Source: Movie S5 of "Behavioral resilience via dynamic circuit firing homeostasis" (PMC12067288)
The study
The authors weaken transmission between motor neurons and muscle in Drosophila larvae, by genetic changes on either side of the synapse, and examine crawling, motor neuron activity and the activity of neurons upstream.

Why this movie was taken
It shows activity of PMSIs (period-positive median segmental interneurons), inhibitory premotor neurons in the ventral nerve cord (VNC). R70C01-LexA drives the calcium sensor GCaMP6m in these cells (greyscale, brighter when calcium rises). The caption says SynapGCaMP6m, but the text describes cytosolic GCaMP6m. The text cites the movie when describing control animals, so this is probably a control larva; the caption gives no genotype. An intact third-instar larva is held in a narrow chamber and imaged by widefield fluorescence at low magnification, covering the VNC. PMSI processes lie in separate abdominal segments. Single panel; the meaning of the green box and the head-tail orientation are not stated. Acquisition was at 20 Hz; the label reads 4X playback. No clock or scale bar.

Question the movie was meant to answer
When and where does calcium change in PMSI processes along the nerve cord, and how is activity in different segments related in time?

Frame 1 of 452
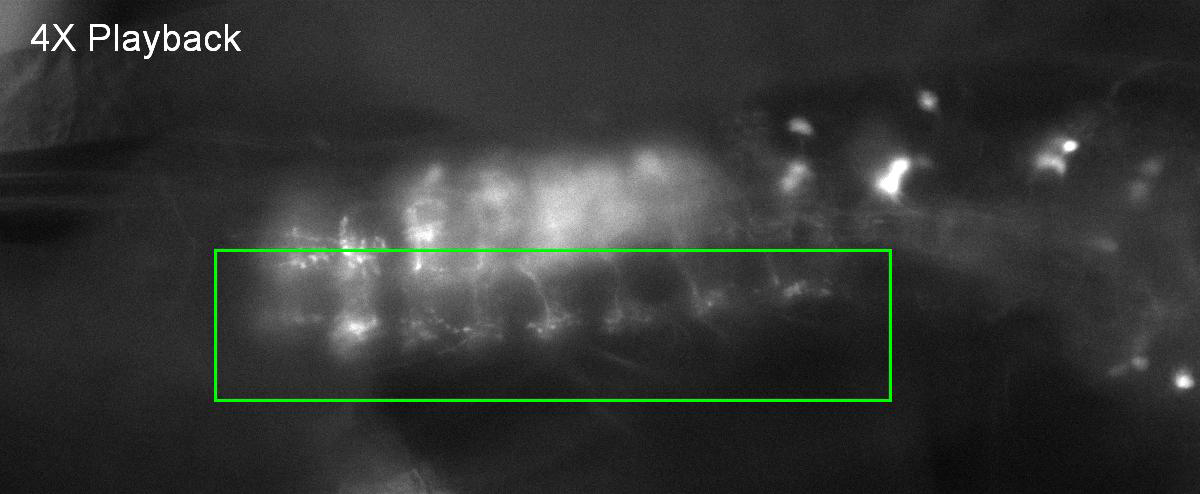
The larval nerve cord repeats a motor circuit in every segment, and PMSIs are one of its inhibitory parts. In other work, these local premotor neurons release glutamate onto motor neurons, which hyperpolarizes them through glutamate-gated chloride channels, so each segment's motor burst ends promptly and the crawling wave moves on at speed. During crawling, activity normally travels from segment to segment, tail to head for forward movement and the reverse for backward. GCaMP6m reports the calcium that enters as PMSIs fire, so a wave should appear as successive brightening of neighbouring segments, smoothed by the sensor's decay over hundreds of milliseconds. The movie tests whether PMSIs follow that order in an intact larva whose muscles and sensory feedback still operate.

Here the PMSI arbors form a segmental series inside the box, several joined by thin neurites to a blurred bright mass, probably out-of-focus cell bodies and neuropil. One segment near one end of the cord is brightest, in the boxed arbor and in the matching processes across from it, while the segments further along are dimmer. That could be a local calcium rise, perhaps part of a wave, but a single frame cannot separate activity from uneven expression or focus. Head-tail direction is also unknown.

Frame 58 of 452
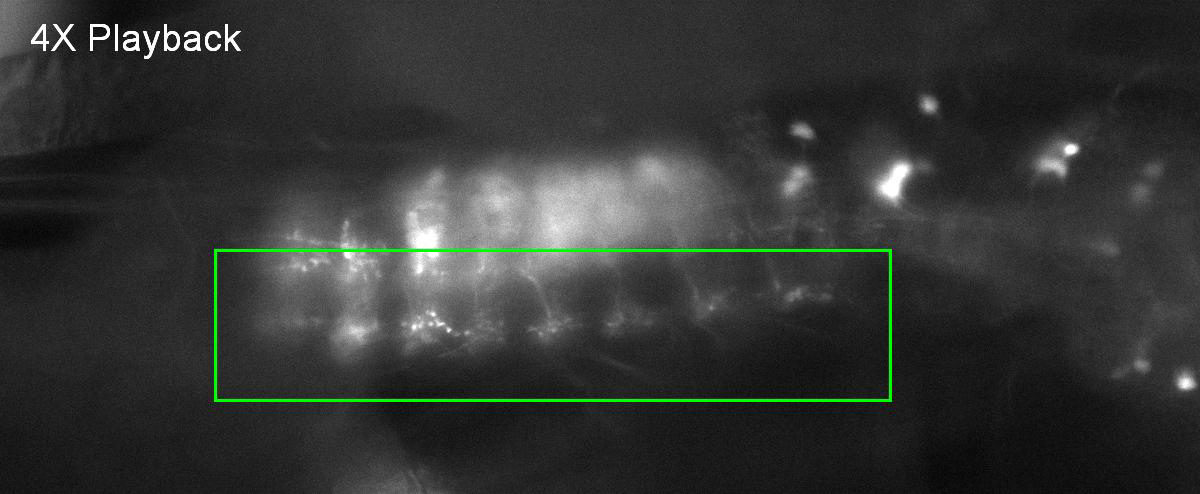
PMSI activity has moved on by one segment. The arbor that was brightest at the start loses calcium gradually, while its neighbour toward the middle of the cord gains it from the start of the interval, overtakes it about 2.2 s in and is clearly brightest by the end. The rise fills a string of beaded varicosities, probably presynaptic release sites. The processes facing them, nearer the bright midline mass, brighten at the same time. These could belong to the other side of the segment, but where neurites join the two rows they could equally be the medial parts of the same PMSIs, so joint left-right recruitment is not shown. Segments further along stay near their starting level, and the cord barely shifts, which argues against movement or focus as the cause.

The earlier bright segment was therefore at least partly active, not just strongly labelled. The overlap between falling and rising segments fits staggered firing blurred by GCaMP6m decay. If every acquired frame is shown, the rise has lasted almost 3 s, slow compared with free crawling, where a whole forward wave takes about 1 s (PMC4637366); confinement may contribute. One step suggests a wave but does not yet establish one.

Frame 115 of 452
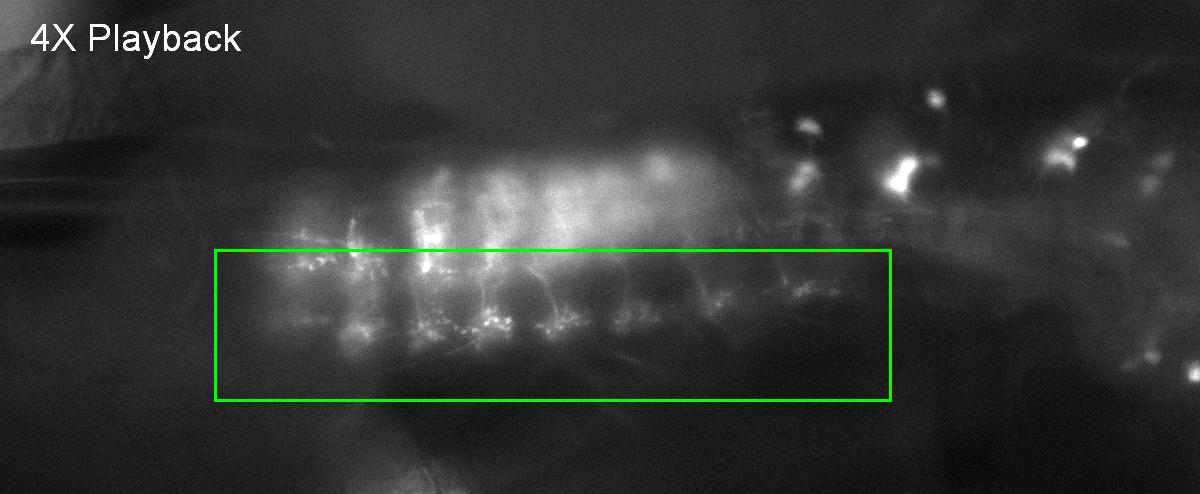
PMSI activity has advanced by another segment in the same direction, so there are now two consecutive steps and a travelling wave is the better reading. The previously active arbor loses calcium gradually while its neighbour gains it. The two are about equal a little past midway, and by the end the neighbour's varicosities and the neurite feeding them are clearly brighter. The next arbor along rises only slightly, perhaps the start of its turn.

The lead changes hands about 2.4 s after the previous change if all frames are shown, and the whole exchange takes roughly 3 s; two changes are too few to call the delay regular. The decline lasts about 2 s, longer than GCaMP6m decay alone would probably give, so PMSI firing likely tapers off and overlaps with the next segment's rise. In isolated nerve cords PMSIs fire slightly later than motor neurons, by about half a segment (PMC4559423), so inhibition handed on like this could trail the motor burst, though motor neurons are not imaged here. The medial process facing the new leader brightens by about a quarter along with its beads, so the segment's medial and lateral PMSI processes rise together; which side the medial ones belong to is unclear. The cord shifts slightly, but neighbouring arbors change oppositely, which favours calcium over movement.

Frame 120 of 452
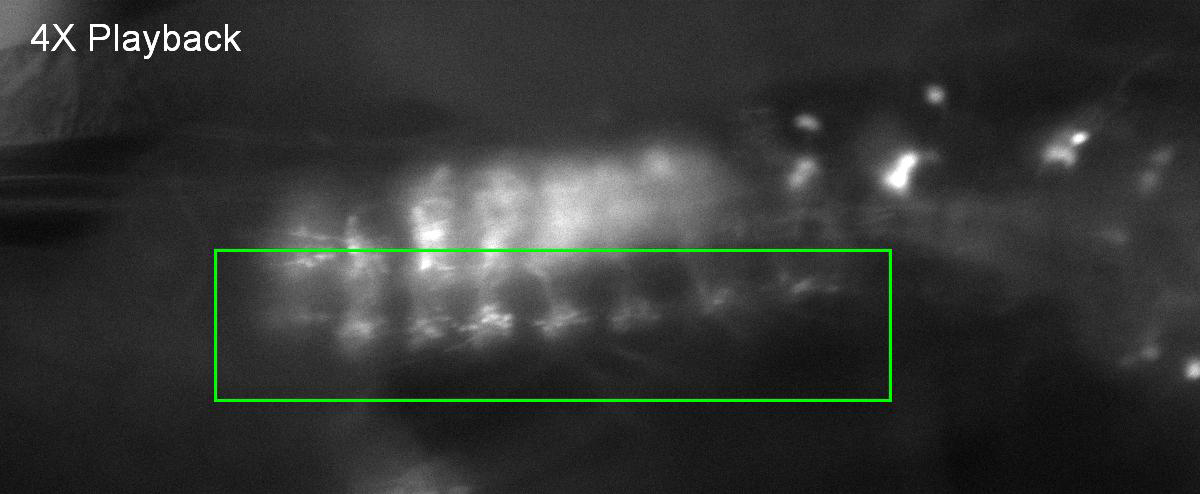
PMSI activity has not moved on in this quarter second (if all frames are shown). The wave still sits in the same segment, its varicosities staying brightest while the arbor behind remains dim and the next arbor along holds its slight elevation. That fits the roughly 3 s step seen so far, since a handover should be barely detectable over so short a time.

What does change is the nerve cord's position: in the last frame the varicosities of every segment smear along the cord's long axis at once, so the cord probably jerked during that exposure. The dimmer, wider look of the beads is therefore motion blur, not a fall in calcium. In an intact larva, body-wall contraction or internal tissue movement could tug the cord this way, but no muscle contraction can be identified here, so a link to the PMSI wave is only a guess.

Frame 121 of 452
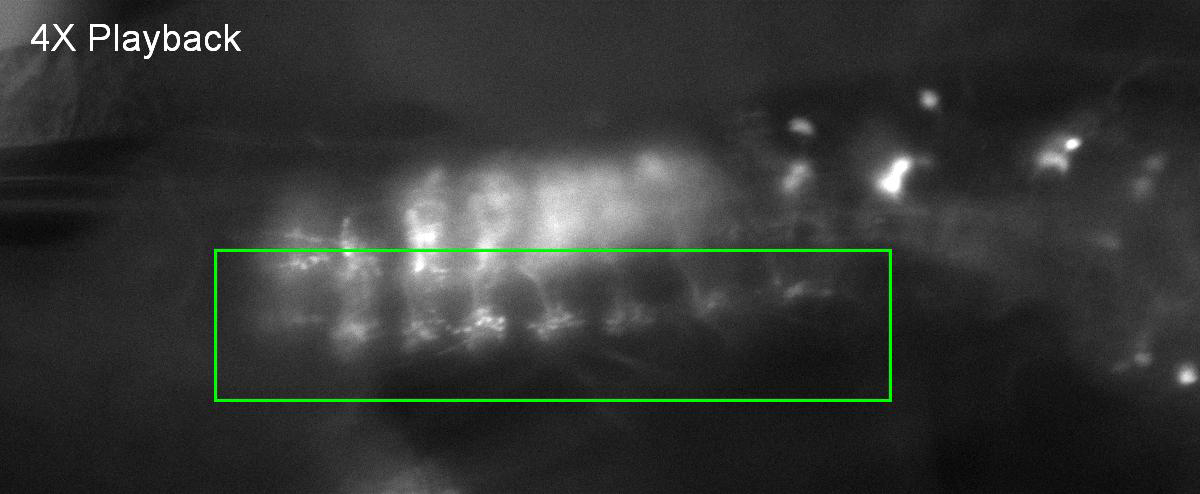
PMSI activity is unchanged over this single frame, about 50 ms if every acquired frame is shown. The same segment leads, with its varicosities still the brightest in the boxed row and the segments on either side holding their levels. That is expected, because a handover taking about 3 s would advance almost imperceptibly in this time.

The nerve cord itself keeps moving. All the arbors, and the bright cells or processes beyond them, shift together along the cord's long axis toward the end where the wave began, with a small sideways component. The beads are sharp again and as bright as before the jerk, which supports the motion-blur reading of the last frame. The tissue at the edge of the view hardly moves, so the cord is probably sliding inside the body rather than the whole larva slipping in the chamber. Contracting muscles or moving viscera could pull it, but neither can be identified here.

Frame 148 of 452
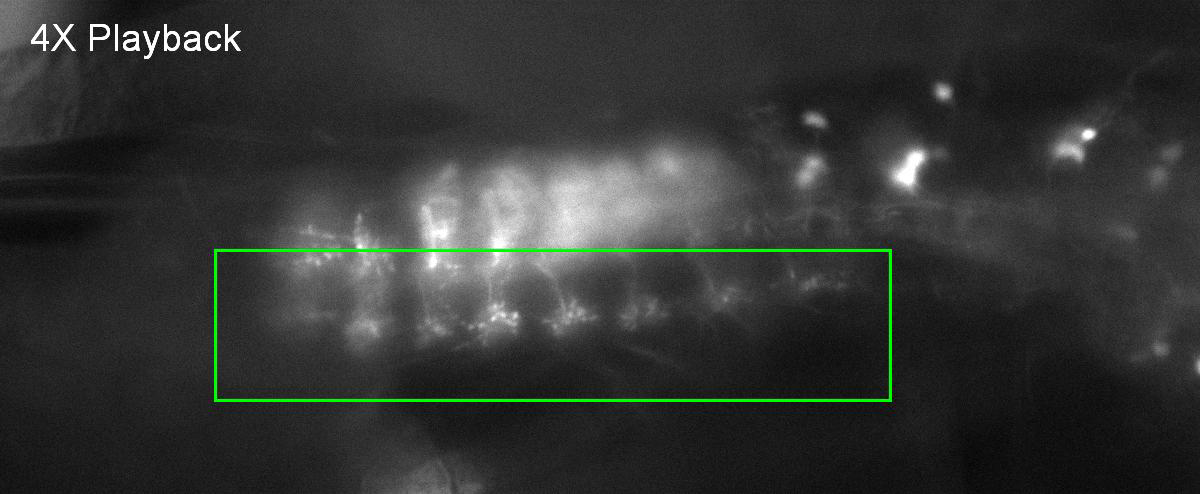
PMSI activity stays centred on the same segment but begins to spread to the next. The leading varicosities remain brightest over these 27 frames (about 1.4 s if all are shown), while the neighbour ahead gains calcium slowly and the neurite leading into it stands out better. The arbor behind fades a little further. This looks like an early, gradual handover. The two arbors were equal midway through the last step but are not yet equal here, so this step may be slower.

In the leading segment, the process on the midline side also brightens, while its counterpart in the segment behind dims slightly. The medial processes therefore follow the same segment order as the boxed arbors, although sharper focus could contribute and their side of the body is uncertain.

The nerve cord drifts back along its axis in the direction the wave travels, reversing the earlier slide. All arbors move together, so this shift alone does not explain their different brightness changes. What moves the cord remains unresolved.

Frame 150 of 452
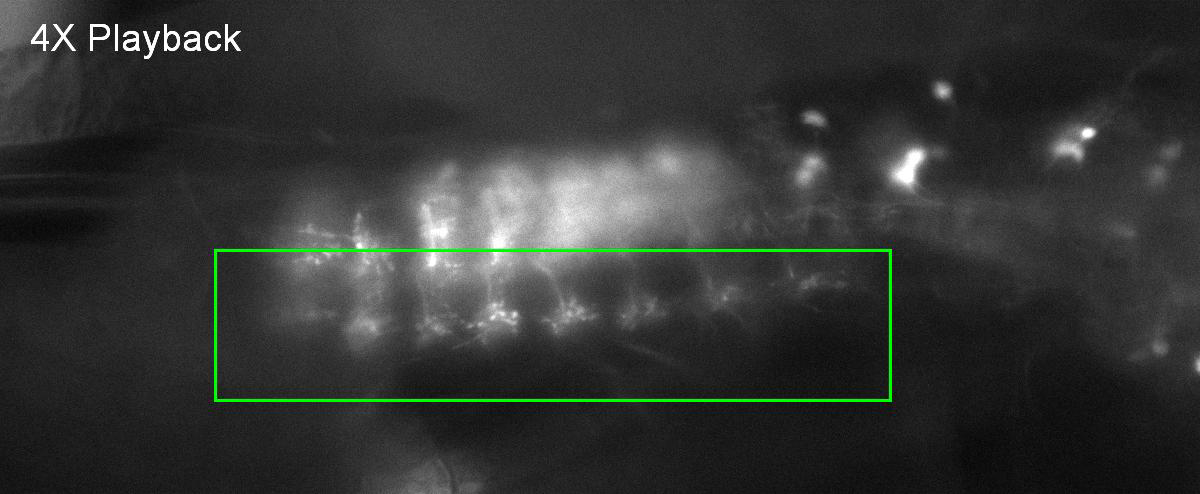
PMSI activity does not measurably advance over these two frames, about 0.1 s if all are shown. The same segment leads. Its varicosities are still brighter than those of the neighbour ahead, and that neighbour and its neurite hold the modest calcium rise they had already gained. The arbor behind stays dim. With earlier steps taking about 3 s, a gradual handover would change the balance between two segments by only a few percent in this time, less than the flicker between frames. The pause therefore neither supports nor weakens the idea that this step is slower than the others.

The absence of any abrupt rise fits slowly building PMSI activity rather than a sudden synchronous burst, though so short a window is weak evidence. The nerve cord is almost still, so its faster sliding has subsided for now.

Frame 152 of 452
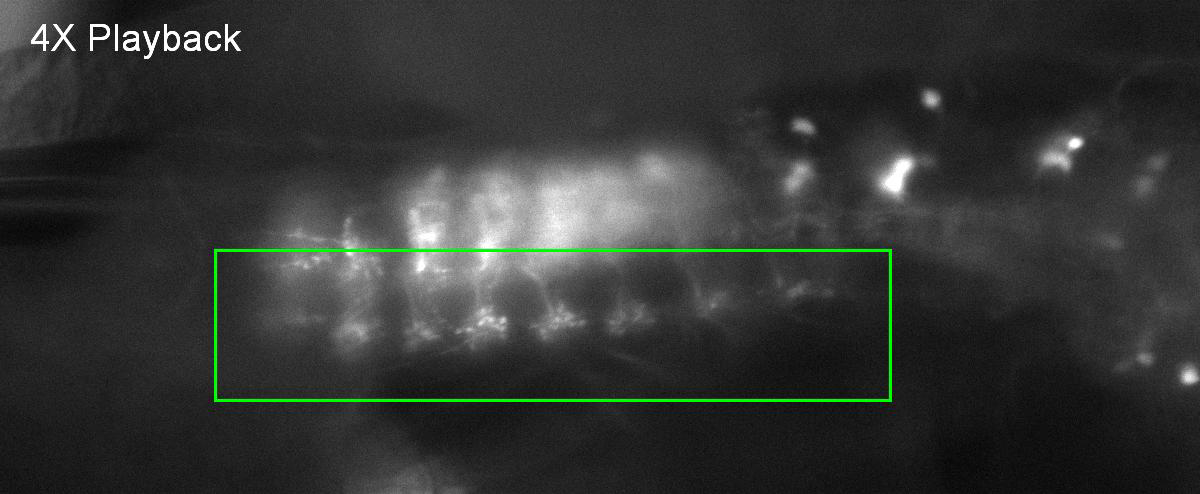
PMSI activity holds in the same segment over these two frames, about 0.1 s if all are shown. The leading varicosities remain the brightest in the boxed row, the neighbour ahead keeps its partial calcium rise, and the arbor behind stays dim. The beads smear together midway and end slightly softer in all segments, which points to motion and a small focus change rather than PMSIs falling silent.

The nerve cord has jerked again toward the end where the wave began, with a smaller sideways shift, so the calm of the last note was brief. This repeats the earlier jerk about 1.5 s later, after the slow drift back between them. Repeated tugging by muscle or viscera is plausible, but two jerks do not establish a rhythm. Because PMSI activity stayed in the same segment through both, neither jerk coincides with a visible handover, which weakens the guess that each jerk is tied to a PMSI wave step.

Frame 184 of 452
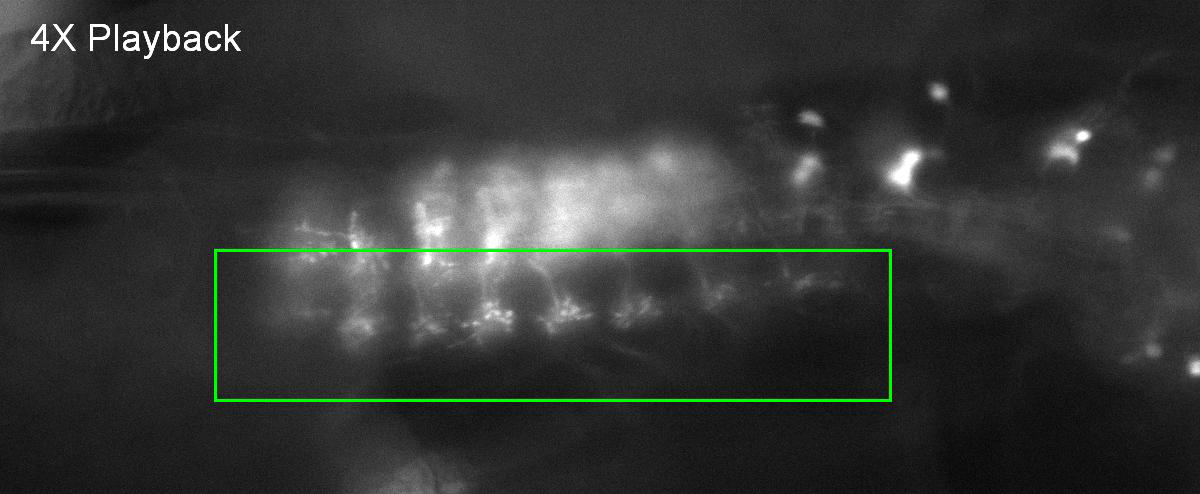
PMSI activity still leads in the same segment, but recruitment is slowly building ahead of it. Over these 32 frames (about 1.6 s if all are shown), the leading varicosities stay at a nearly constant level while the neighbour ahead keeps gaining calcium, and the arbor beyond that rises faintly as well. The arbor behind fades slightly further. The handover is therefore slow, not stopped. The leader has held the top level for over 4 s without being overtaken, longer than the previous segment did, so the time each segment leads varies.

GCaMP6m would probably have faded noticeably in this time if firing had stopped, so the leader's PMSIs are probably still active while those ahead are recruited. Overlap this long would put at least two neighbouring segments under PMSI inhibition at once. Confinement could be slowing the motor programme, since physically restricted larvae have long cycle periods in other work (PMC10409504), but that is not tested here.

The nerve cord is nearly still at first, then drifts back in the wave's direction, as after the first jerk, with no change in which PMSIs lead.

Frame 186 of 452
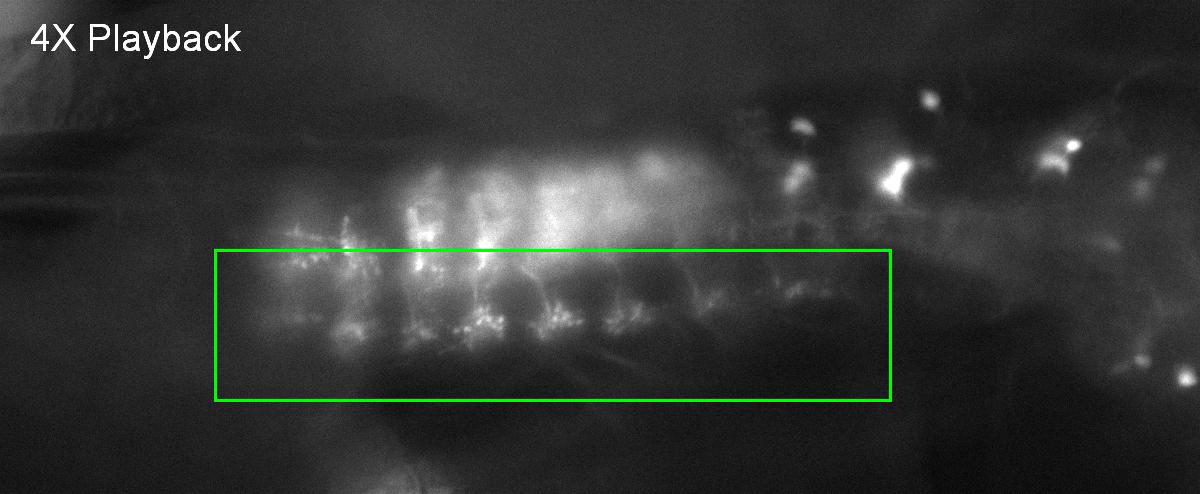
PMSI activity stays in the same segment over these two frames, about 0.1 s if all are shown. The leading varicosities remain slightly brighter than those of the neighbour ahead, which keeps its partial calcium rise, while the arbor behind stays dim. The beads soften together midway and then regain their sharpness and brightness, so this is motion blur, not a dip in PMSI firing. The window is too short to show whether the wave is stalled or just slow.

The nerve cord jerks again toward the end where the wave began, with a smaller sideways component. This is the third such jerk, about 1.7 s after the second, which came about 1.5 s after the first. That similar spacing makes a repeating internal pull more likely, perhaps from gut or body-wall muscle, though its source is not visible. All three jerks fell while one segment led, so they do not match the PMSI wave's steps one to one.

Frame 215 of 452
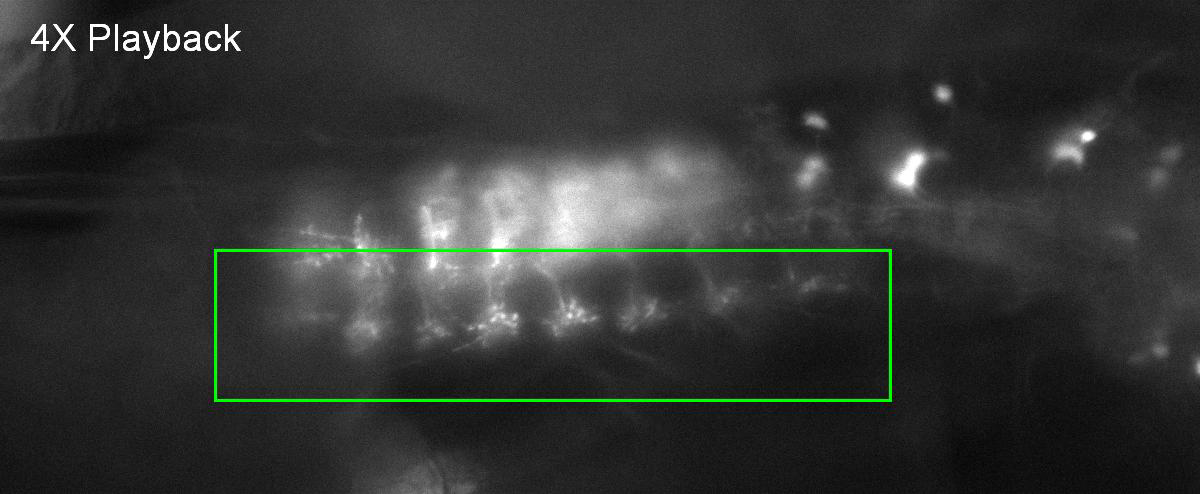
PMSI activity is still being handed on, though slowly. Over these 29 frames (about 1.5 s if all are shown), the leading varicosities hold a plateau while the neighbour ahead continues to gain calcium and nearly matches them by the end. The glow medial to that neighbour also strengthens a little. The arbor beyond the pair rises only faintly, and the one behind stays low.

The leader has now been on its plateau for about 5 s, several times the expected GCaMP6m decay. A resting glow from uneven expression could not explain a steady rise confined largely to the next segment, so the better reading is sustained firing in the leader with gradual recruitment ahead. Two adjacent segments are therefore probably under PMSI inhibition at the same time.

The nerve cord is nearly still at first, then drifts in the direction of the earlier wave, as after the previous jerks. This slow return does not change the leader either.

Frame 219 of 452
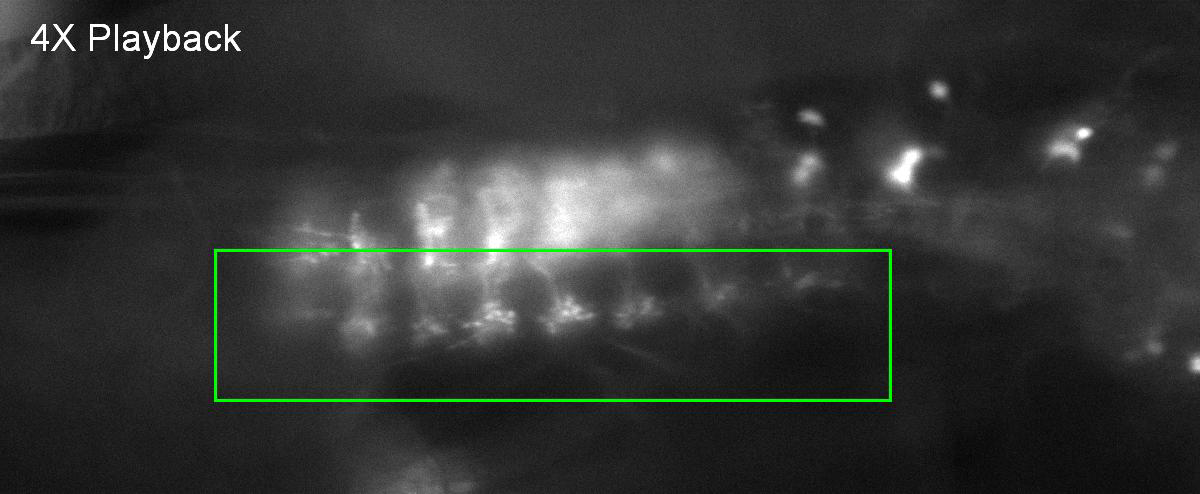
PMSI activity reaches a balance between two neighbouring segments. Over these four frames (about 0.2 s if all are shown), the long-leading arbor and the one ahead become about equally bright, the outcome of the slow rise ahead, and the arbors on either side stay lower. The slight softening of every arbor in the last frame is motion or focus, not a shared fall in calcium.

The nerve cord sits still and then jerks again in the last frame, toward the end where the wave began and slightly sideways. This is the fourth such jerk, about 1.7 s after the third. With three intervals of roughly 1.6 to 1.7 s, a rhythmic internal pull is now well supported. Larval heartbeats are usually faster, so gut, pharyngeal or body-wall muscle is a better guess, but none is identified here. Four near-identical jerks span a slow, continuous PMSI handover with no step in calcium at any of them, so their rhythm seems separate from the wave, at least in these segments.

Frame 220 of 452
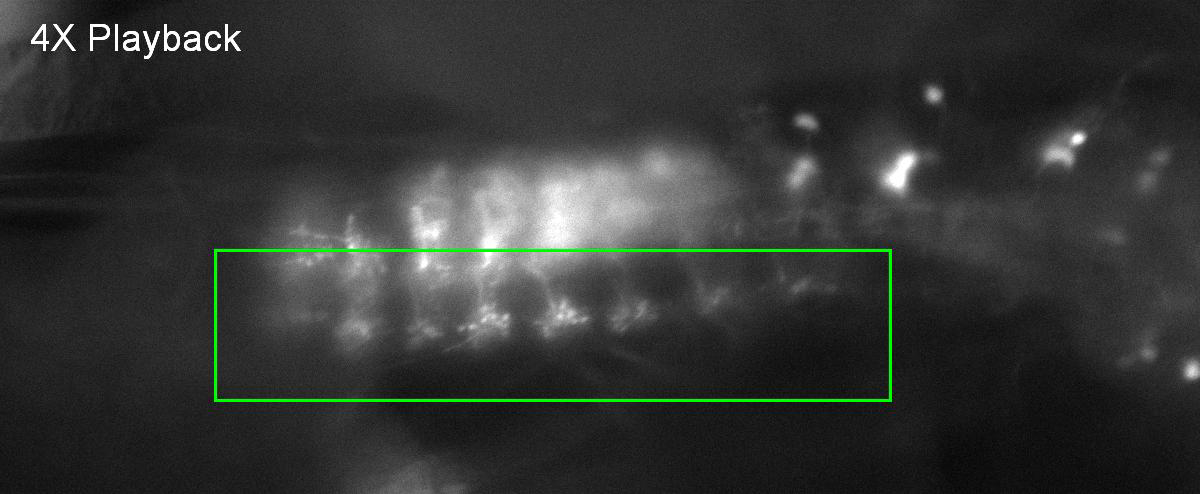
PMSI activity is unchanged over this single frame, about 50 ms if all are shown. Two neighbouring segments, the long-time leader and the one ahead of it, share the brightest varicosities at about the same level, the arbors on either side stay lower, and no segment begins a new rise. So short a step cannot show which of the pair will lead.

The nerve cord is still completing its fourth jerk, sliding a little further toward the end where the wave began and slightly sideways. The beads and fine neurites are distinct again at about their earlier brightness, so the softening one frame ago was mainly motion blur, not a shared loss of calcium. The bright cells or processes beyond the arbors move by about the same amount, which suggests the cord and nearby tissue are pulled as one piece, with little stretching between segments. Gut, pharyngeal or body-wall muscle remains a plausible source, but none can be identified here.

